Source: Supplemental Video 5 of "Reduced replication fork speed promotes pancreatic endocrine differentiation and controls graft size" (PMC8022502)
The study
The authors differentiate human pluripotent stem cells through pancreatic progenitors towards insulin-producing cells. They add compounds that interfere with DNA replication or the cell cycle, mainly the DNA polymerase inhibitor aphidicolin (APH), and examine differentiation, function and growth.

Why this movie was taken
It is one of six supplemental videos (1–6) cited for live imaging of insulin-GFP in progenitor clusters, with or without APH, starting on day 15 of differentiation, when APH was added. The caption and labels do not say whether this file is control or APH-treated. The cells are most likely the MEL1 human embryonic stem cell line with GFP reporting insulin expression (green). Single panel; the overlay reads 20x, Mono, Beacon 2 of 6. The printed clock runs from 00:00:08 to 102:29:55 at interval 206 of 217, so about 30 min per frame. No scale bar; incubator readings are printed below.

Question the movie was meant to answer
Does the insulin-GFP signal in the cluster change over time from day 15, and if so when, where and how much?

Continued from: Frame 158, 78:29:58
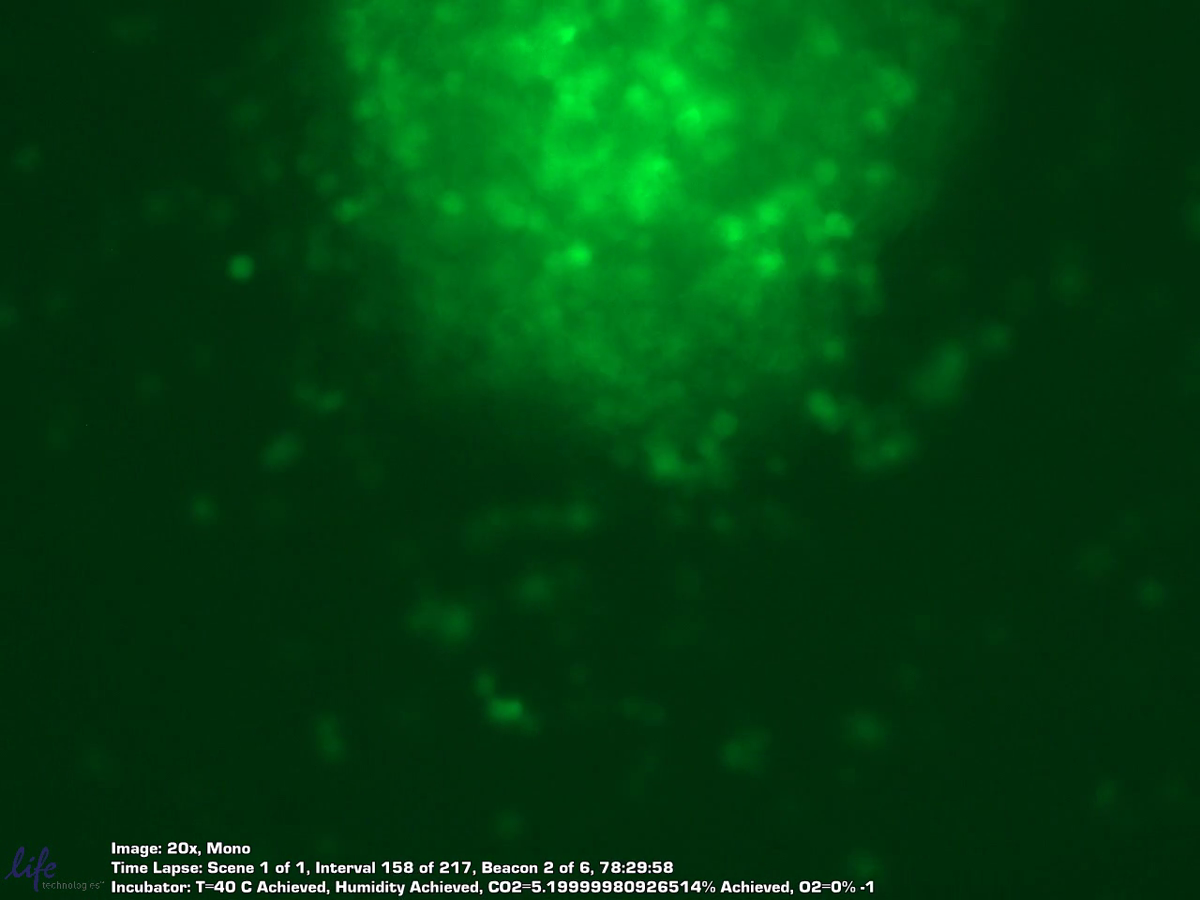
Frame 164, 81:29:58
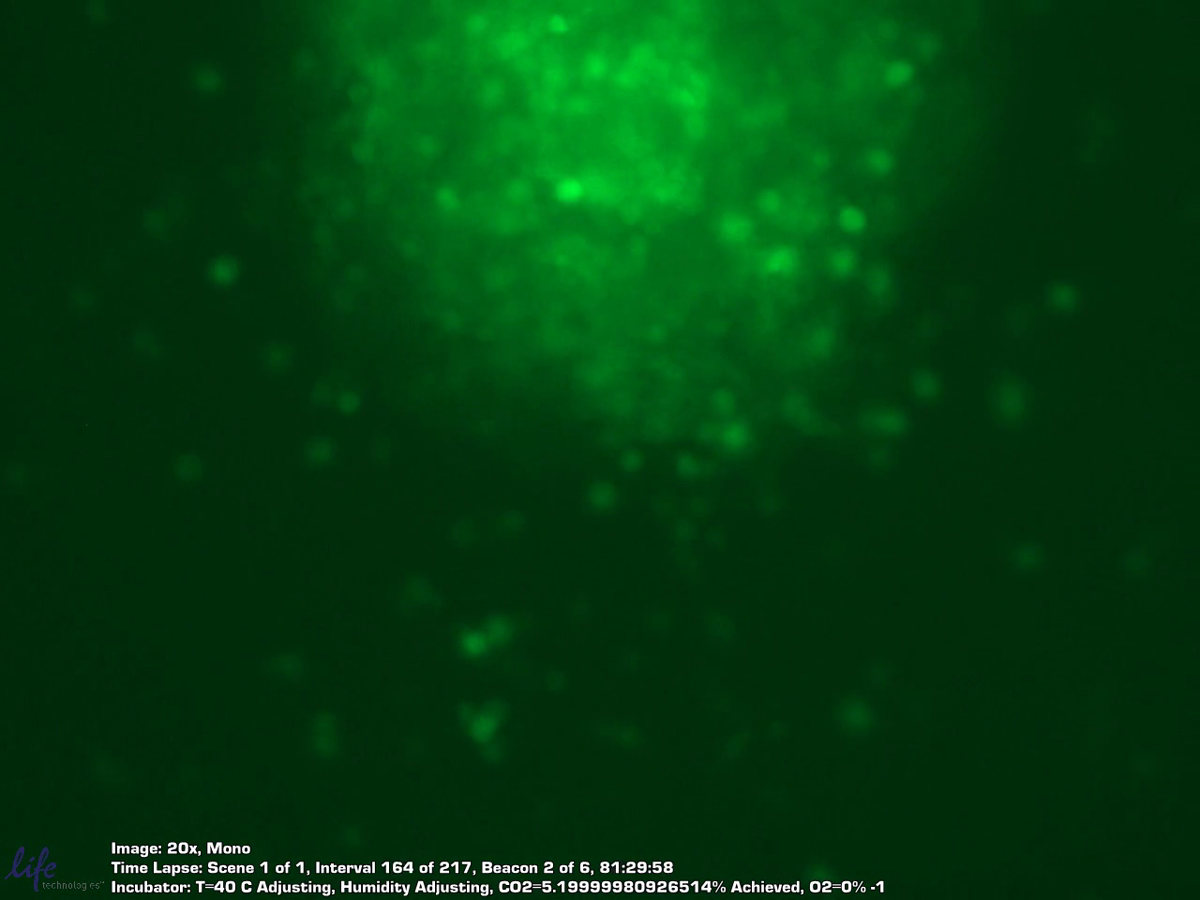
The tissue keeps losing cohesion at its lower margin, and its reporter signal has turned from plateau to decline. GFP in the core falls by about a sixth in three hours, and the lower tissue fades as much, while the medium hardly changes. Because GFP is stable, this does not show insulin switching off; cell loss or leakage is the likelier cause, with thinning or a focus change possible.

GFP-positive cells at the tip draw into a brighter clump by about 80–80.5 hours, which then dims as several small round bodies come to lie separately just below it. The arc outside the lower right margin also breaks into isolated spots, some farther out. Weakening cell–cell adhesion probably continues, though dying cells and drifting debris would look similar.

Near the right margin, the rounded insulin-expressing cells stay in place but become more clearly separate, so they are not compacting into an islet-like aggregate.

Deeper in, the compact cell I called persistent blurs away by about 80 hours. Another bright cell appears above it within the final half hour, too fast for new insulin-gene activation, so movement into focus is likelier.

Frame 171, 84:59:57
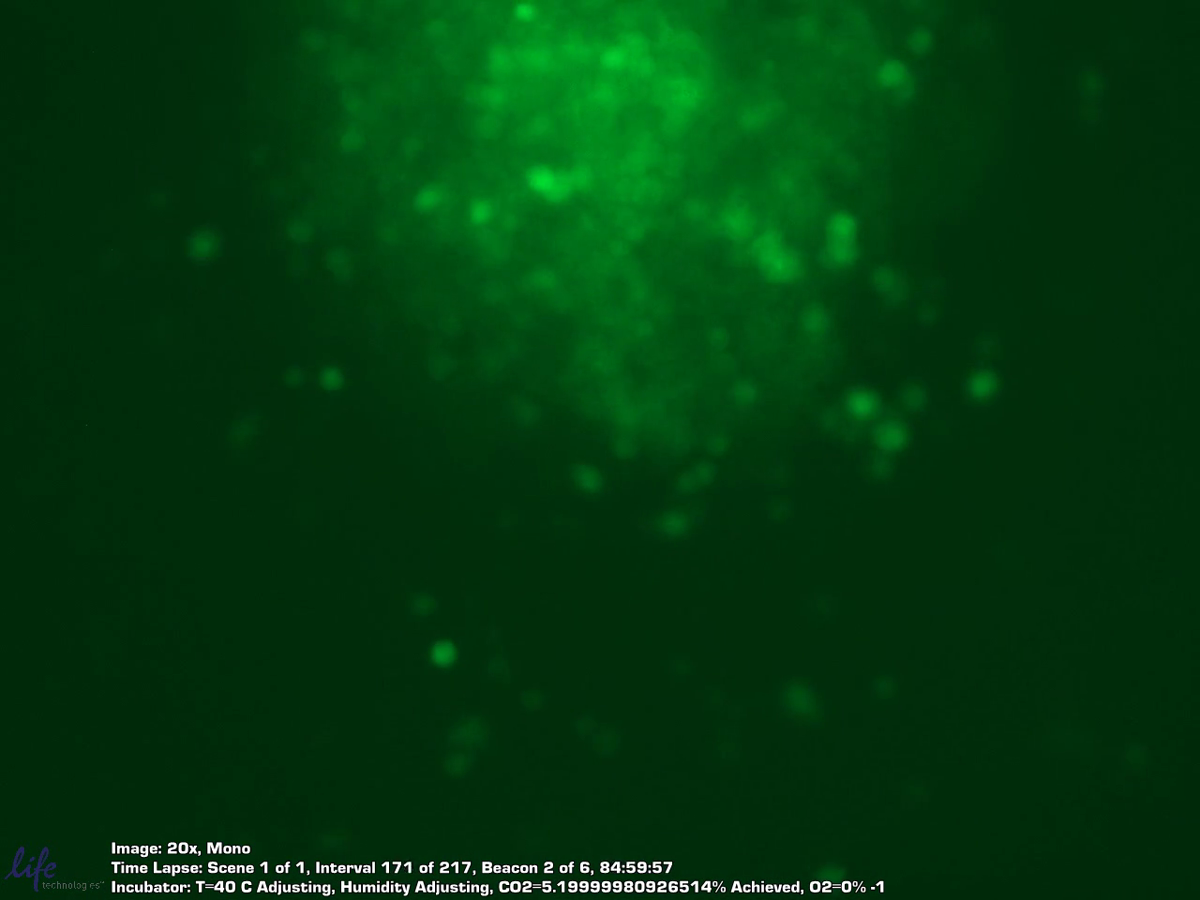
Although the lower margin stays loose and the tissue's reporter keeps fading, some insulin-expressing cells remain active and are making closer contacts. One compact GFP-positive cell moves about four cell widths along the lower right margin and settles beside other rounded cells by 85 hours. Many detached cells shift slightly the opposite way, so passive drift explains this poorly; it is probably crawling on tissue or deposited matrix.

At the right margin, two rounded cells close their gap by about 84 hours and remain joined in a figure-eight. This begins as two separate cells, so it is not division, and it tempers my claim that these cells were not compacting: at least this pair probably now adheres, though overlap in depth could look similar.

In the centre, a dimmer partner becomes distinct beside the bright cell by 82 hours and stays against it. Their unequal brightness favours a neighbour entering focus over division, without excluding it. The deeper glow falls by about another fifth while these cells stay bright, which fits loss of many dim or deep positive cells better than uniform bleaching; there is no evidence of new insulin-gene activation.

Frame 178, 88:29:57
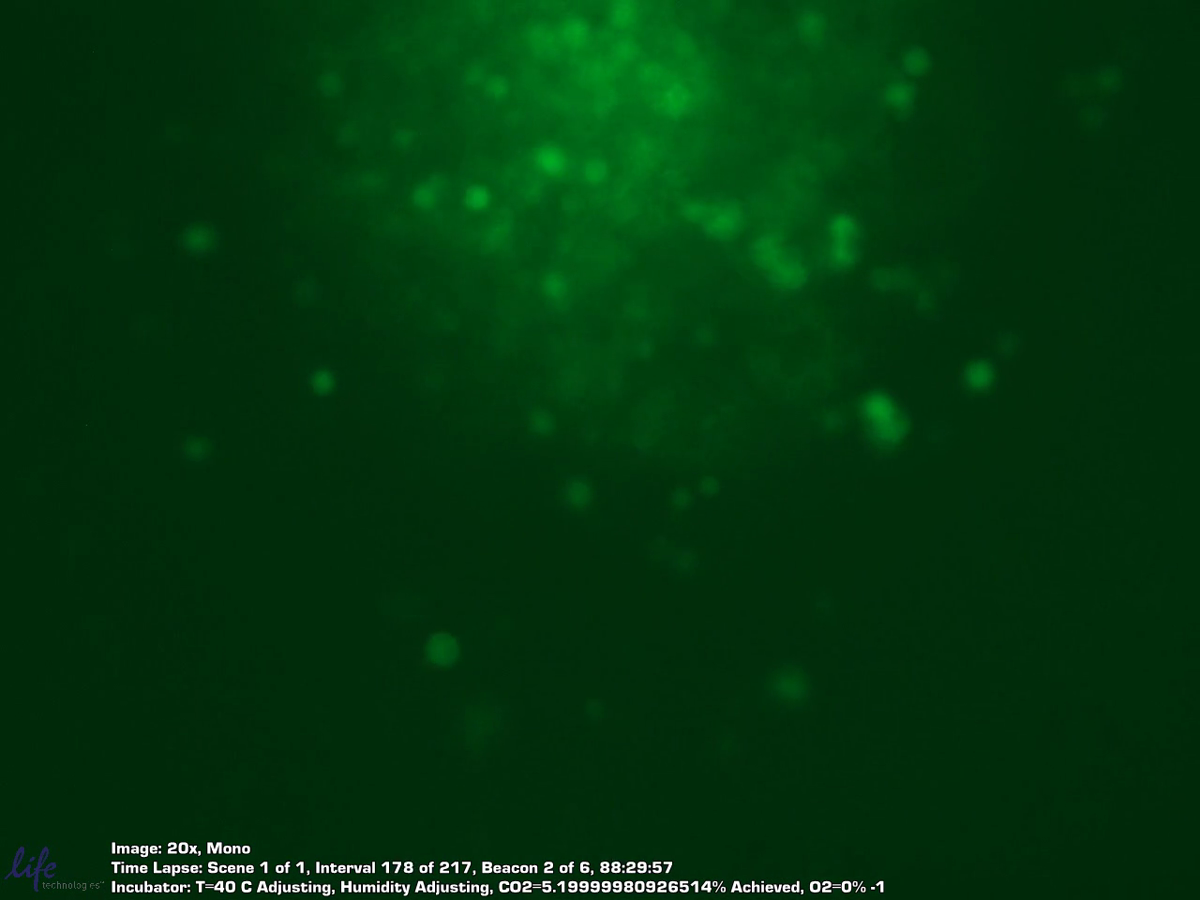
Close contacts between insulin-expressing cells are increasing locally while the tissue around them loses reporter faster. At the lower right margin, two GFP-positive cells close their gap by about 86 hours and form a tight pair by 87 hours, in the group that the crawling cell had joined. They start separate, so this is probably adhesion, not division. The figure-eight pair also persists, so such contacts can last for hours.

The glow falls by nearly a third, in the core and the lower tissue alike. Because GFP is stable, cell loss or leakage explains this better than insulin switching off, though thinning, defocus or some bleaching could contribute.

Well below the tissue, one detached cell abruptly becomes wider and dimmer between 87.5 and 88 hours, and stays so with a fairly defined outline. Swelling with GFP leakage, an early sign of lysis, is likely, but defocus remains possible.

In the centre, the bright cell's dim partner fades within half an hour, and a separate neighbour appears by 87.5 hours, so I was wrong to imply a stable pair there.

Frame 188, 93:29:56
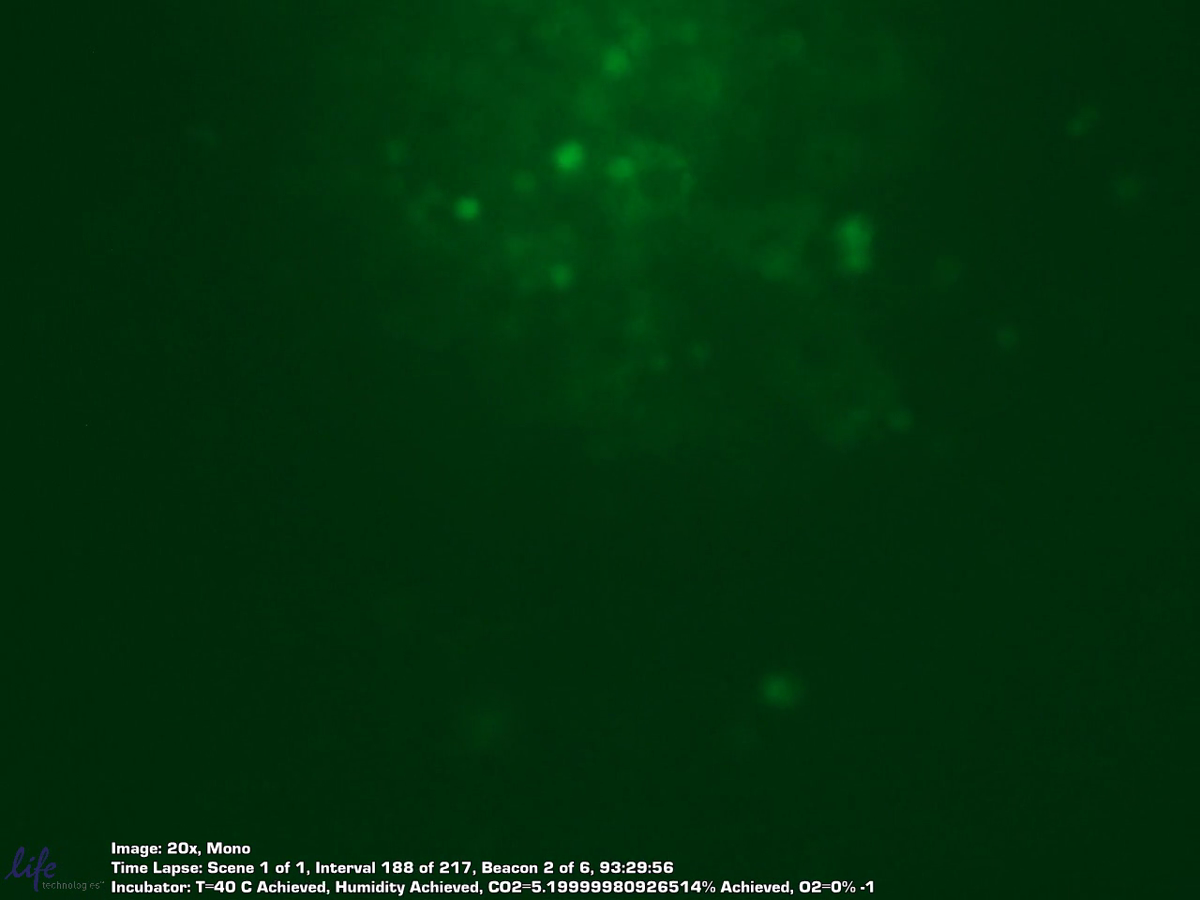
The tissue is now losing insulin-expressing cells faster than new ones become visible, probably through death and detachment. The swollen cell I suspected of lysing is gone by 89.5 hours, which strengthens that reading. Another GFP-positive cell, just below the tissue, follows a similar path: compact at 90 hours, elongated at 91, then rounded and evenly dim by 92, and gone at the end. Membrane rupture with GFP leakage explains such losses better than insulin shut-off, although detached cells could also drift away.

The lower-right pair fails too: one member fades by 91 hours, then the other stretches into a dim, diffuse patch, so that contact did not last as I had implied. The figure-eight pair survives, and several central cells stay bright while the glow drops markedly. Uniform bleaching is therefore unlikely, though defocus or thinning may contribute.

In the centre, a thin-rimmed ring with a darker core emerges by about 92 hours. It may be a small cavity or a swollen, dying cell.

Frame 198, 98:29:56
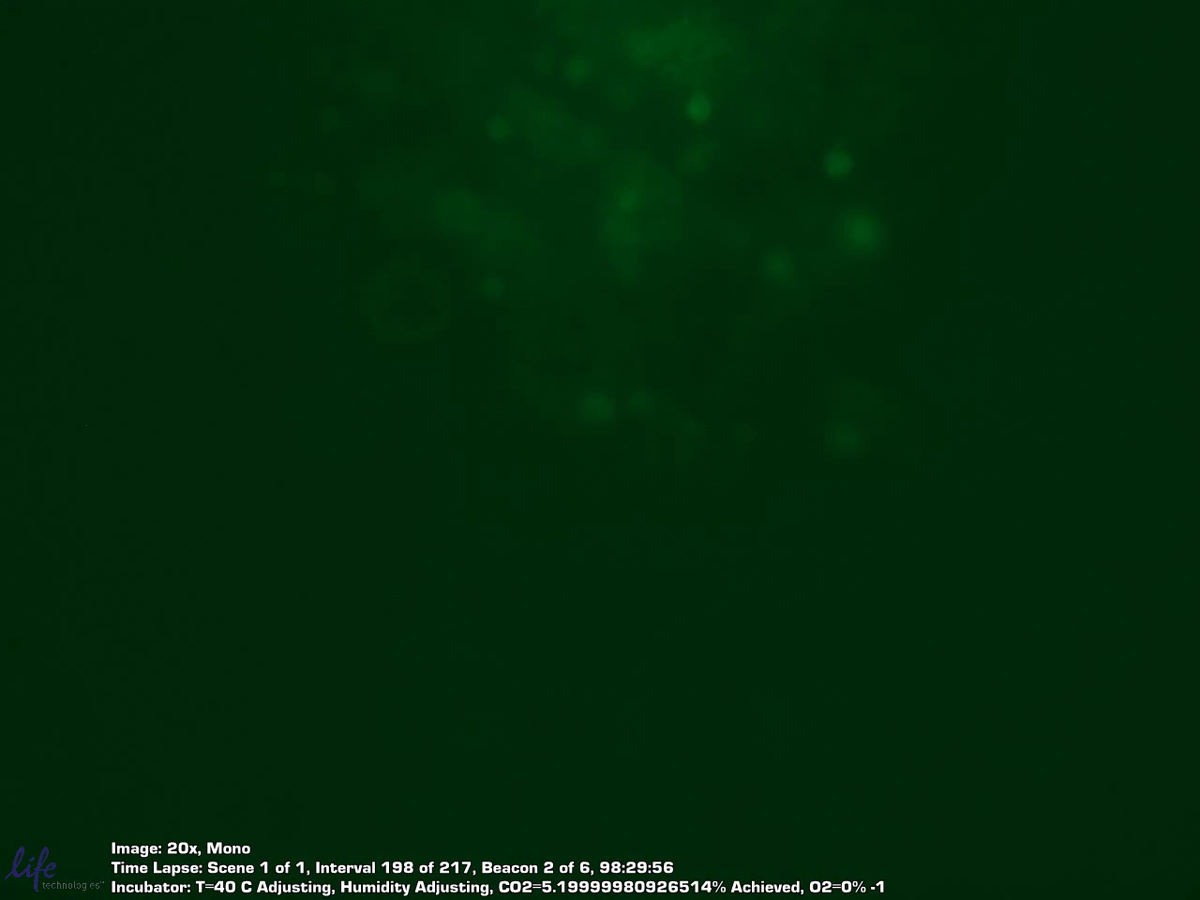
The remaining insulin-expressing cells fade almost in place after an abrupt change of view. Between 94.5 and 95 hours, the bright central cells and ring disappear and a different set of GFP-positive cells appears throughout the tissue. Cells cannot switch insulin on or off that fast. The figure-eight pair hardly moves but blurs, so a change of focal plane is likelier than rotation of the whole cluster, although the tissue could also have settled.

Afterward, most cells shift by less than a cell width, so migration has largely stopped, as expected if their health is failing. GFP dims steadily and the core loses more than half its signal. The medium darkens slightly only near 98 hours, so cell death with leakage explains most of the loss, though defocus could contribute. At the left margin, a thin-rimmed hollow ring nearly three cell widths across becomes clear; it may be a blister or the swollen remains of dying cells.

The figure-eight pair resolves into one rounded cell by about 96.5 hours, through loss, fusion of outlines or overlap. The detached cell below widens and dims exactly when the view changes and is gone by 95.5 hours, so here loss of focus explains it at least as well as lysis.

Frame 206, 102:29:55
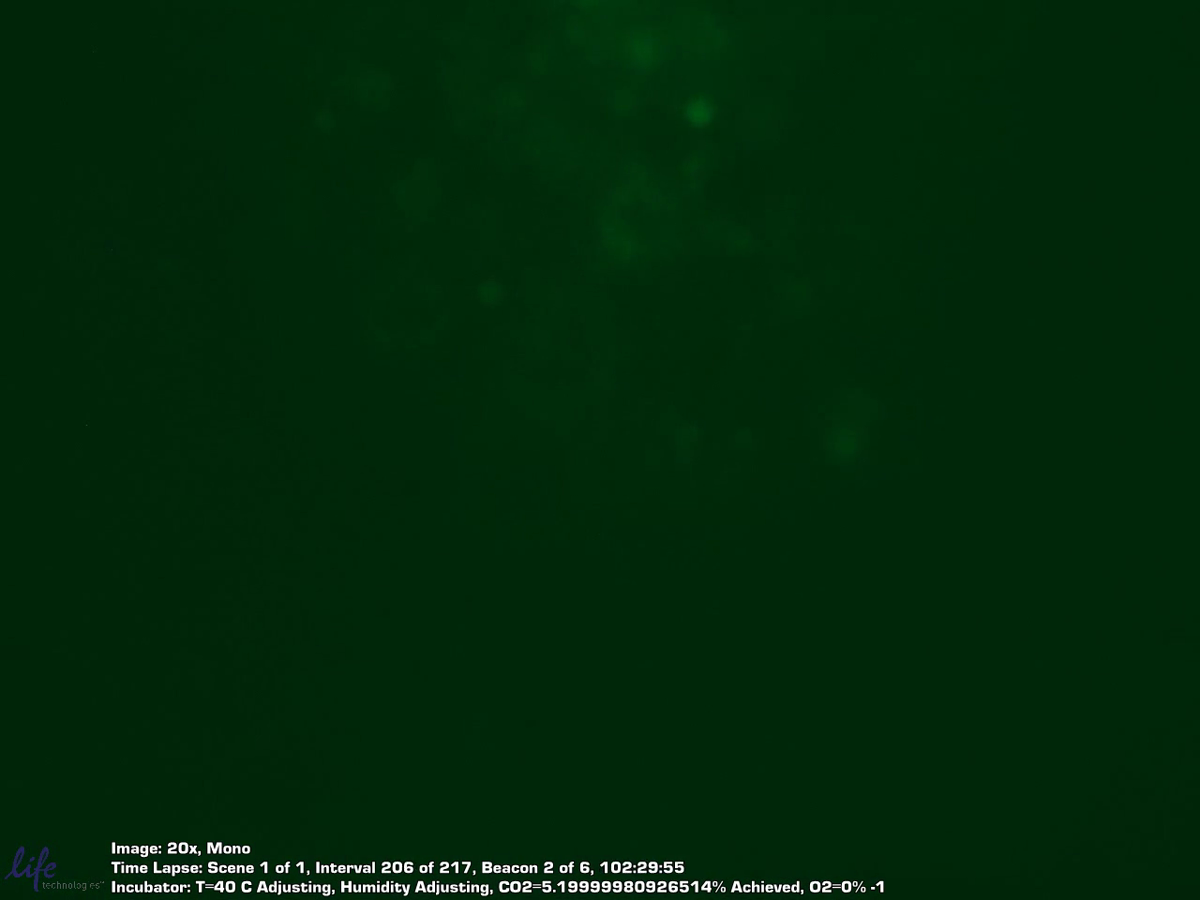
The remaining insulin-expressing cells are now dropping out one by one, most likely by dying. Two bright neighbours at the right margin vanish together between 98.5 and 99 hours, a third beside them goes by 100 hours, and the brightest cell near the lower margin goes by 100.5 hours. Meanwhile the bright upper cell, a small cell on the left and a lower-right cell stay visible in place. Stable GFP cannot decay this fast after insulin shut-off, and weaker illumination or a uniform focus shift would not spare neighbours. Membrane rupture with GFP leakage fits best, although marginal cells could detach or locally leave focus.

The central patch loses its compact bright spot by 101 hours and becomes a dim ring around a dark core, and faint hollow rings persist at the left and below. These resemble swollen or emptied remains more than functioning epithelium, though small cavities are possible. The diffuse glow keeps falling. Surviving cells barely move, and no new cell clearly activates insulin. Nothing in the movie identifies what is killing the cells, and this late decline cannot be attributed to aphidicolin.

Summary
Pancreatic progenitors commit individually to endocrine fate. In other work, a NEUROG3 pulse drives cell-cycle exit and later insulin expression; here GFP reports insulin-gene activity with a delay and persists afterward. At 0 h the cluster was a tapered, attached tissue under a dense mound that vanished within about 6 h, and about two dozen scattered cells carried GFP. Positive cells multiplied without a wave, and the signal climbed almost steadily from before 22 h to about 66–68 h. Early expressers crawled, stretched and briefly linked up through thin processes. From about 35 to 70 h the tissue shortened, probably under cytoskeletal tension. From about 68 h its lower margin shed rounded cells; a few made contacts lasting hours, but no stable islet-like aggregate formed. The signal held a plateau until about 78 h, then fell continuously and was almost gone by 102.5 h, mostly through cell death and detachment, with defocus contributing.

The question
Yes, insulin-GFP changes, rising and then falling. Above the medium, core signal was about 8 units at 22 h, 22 at 35 h, 65 at 53.5 h, 90 at 62 h and 107–109 at 68–72 h, then 83 at 81.5 h, 45 at 88.5 h, 11 at 98.5 h and 7 at 102.5 h; little remained at 108 h. Signal over the whole field also rose about eightfold from 22 to 68 h, while the tissue's visible area shrank by nearly a third from 35 to 68 h. Packing alone therefore cannot explain the rise, although thickening, focus and tissue outside the view prevent counting newly committed cells. The fall shows loss of visible reporter, not insulin shut-off, and an abrupt change of view at 94.5–95 h weakens comparison afterward. The other five positions in the same run (beacons 1 and 3–6) also brightened, topped out at roughly 62–68 h where GFP was bright enough to judge, and lost nearly all GFP by the end, so the decline is shared and not peculiar to this cluster. The printed incubator status switches between "Adjusting" and "Achieved" throughout, at a displayed 40 °C, so it does not date a disturbance. Without treatment labels, nothing can be concluded about aphidicolin.

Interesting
1. The tissue shortens while reporter rises. Contraction might promote endocrine differentiation, or simply accompany it. I am confident of the shortening, not of a causal link. In similar progenitors, depolymerising actin raises endocrine genes [PMC12069894], which argues against tension as the trigger, and a related MEL1 protocol includes a ROCK inhibitor at this stage [PMC10047077]. Blebbistatin and ROCK-inhibitor withdrawal, with confocal counts of GFP-positive nuclei, would test this.

2. Insulin-expressing cells migrate and connect: one marginal cell followed its process early, a line of processes joined central cells at 13.5–16.5 h, and another cell moved about four cell widths at 81.5–85 h against the drift of detached cells. In zebrafish, such protrusions precede endocrine clustering [PMC5818004]. I am fairly sure of movement, less of its purpose. Nuclear tracking with membrane and E-cadherin labels, with and without actin or PI3K inhibition, would test it.

3. GFP-positive cells vanish individually while neighbours stay bright, and all six positions lose their signal late. This suggests lysis from a shared stress such as light, heat or exhausted medium, or from lost adhesion. I am fairly sure of cell loss, not of its cause. Propidium iodide, a caspase reporter, z-stacks and unilluminated controls would separate these.

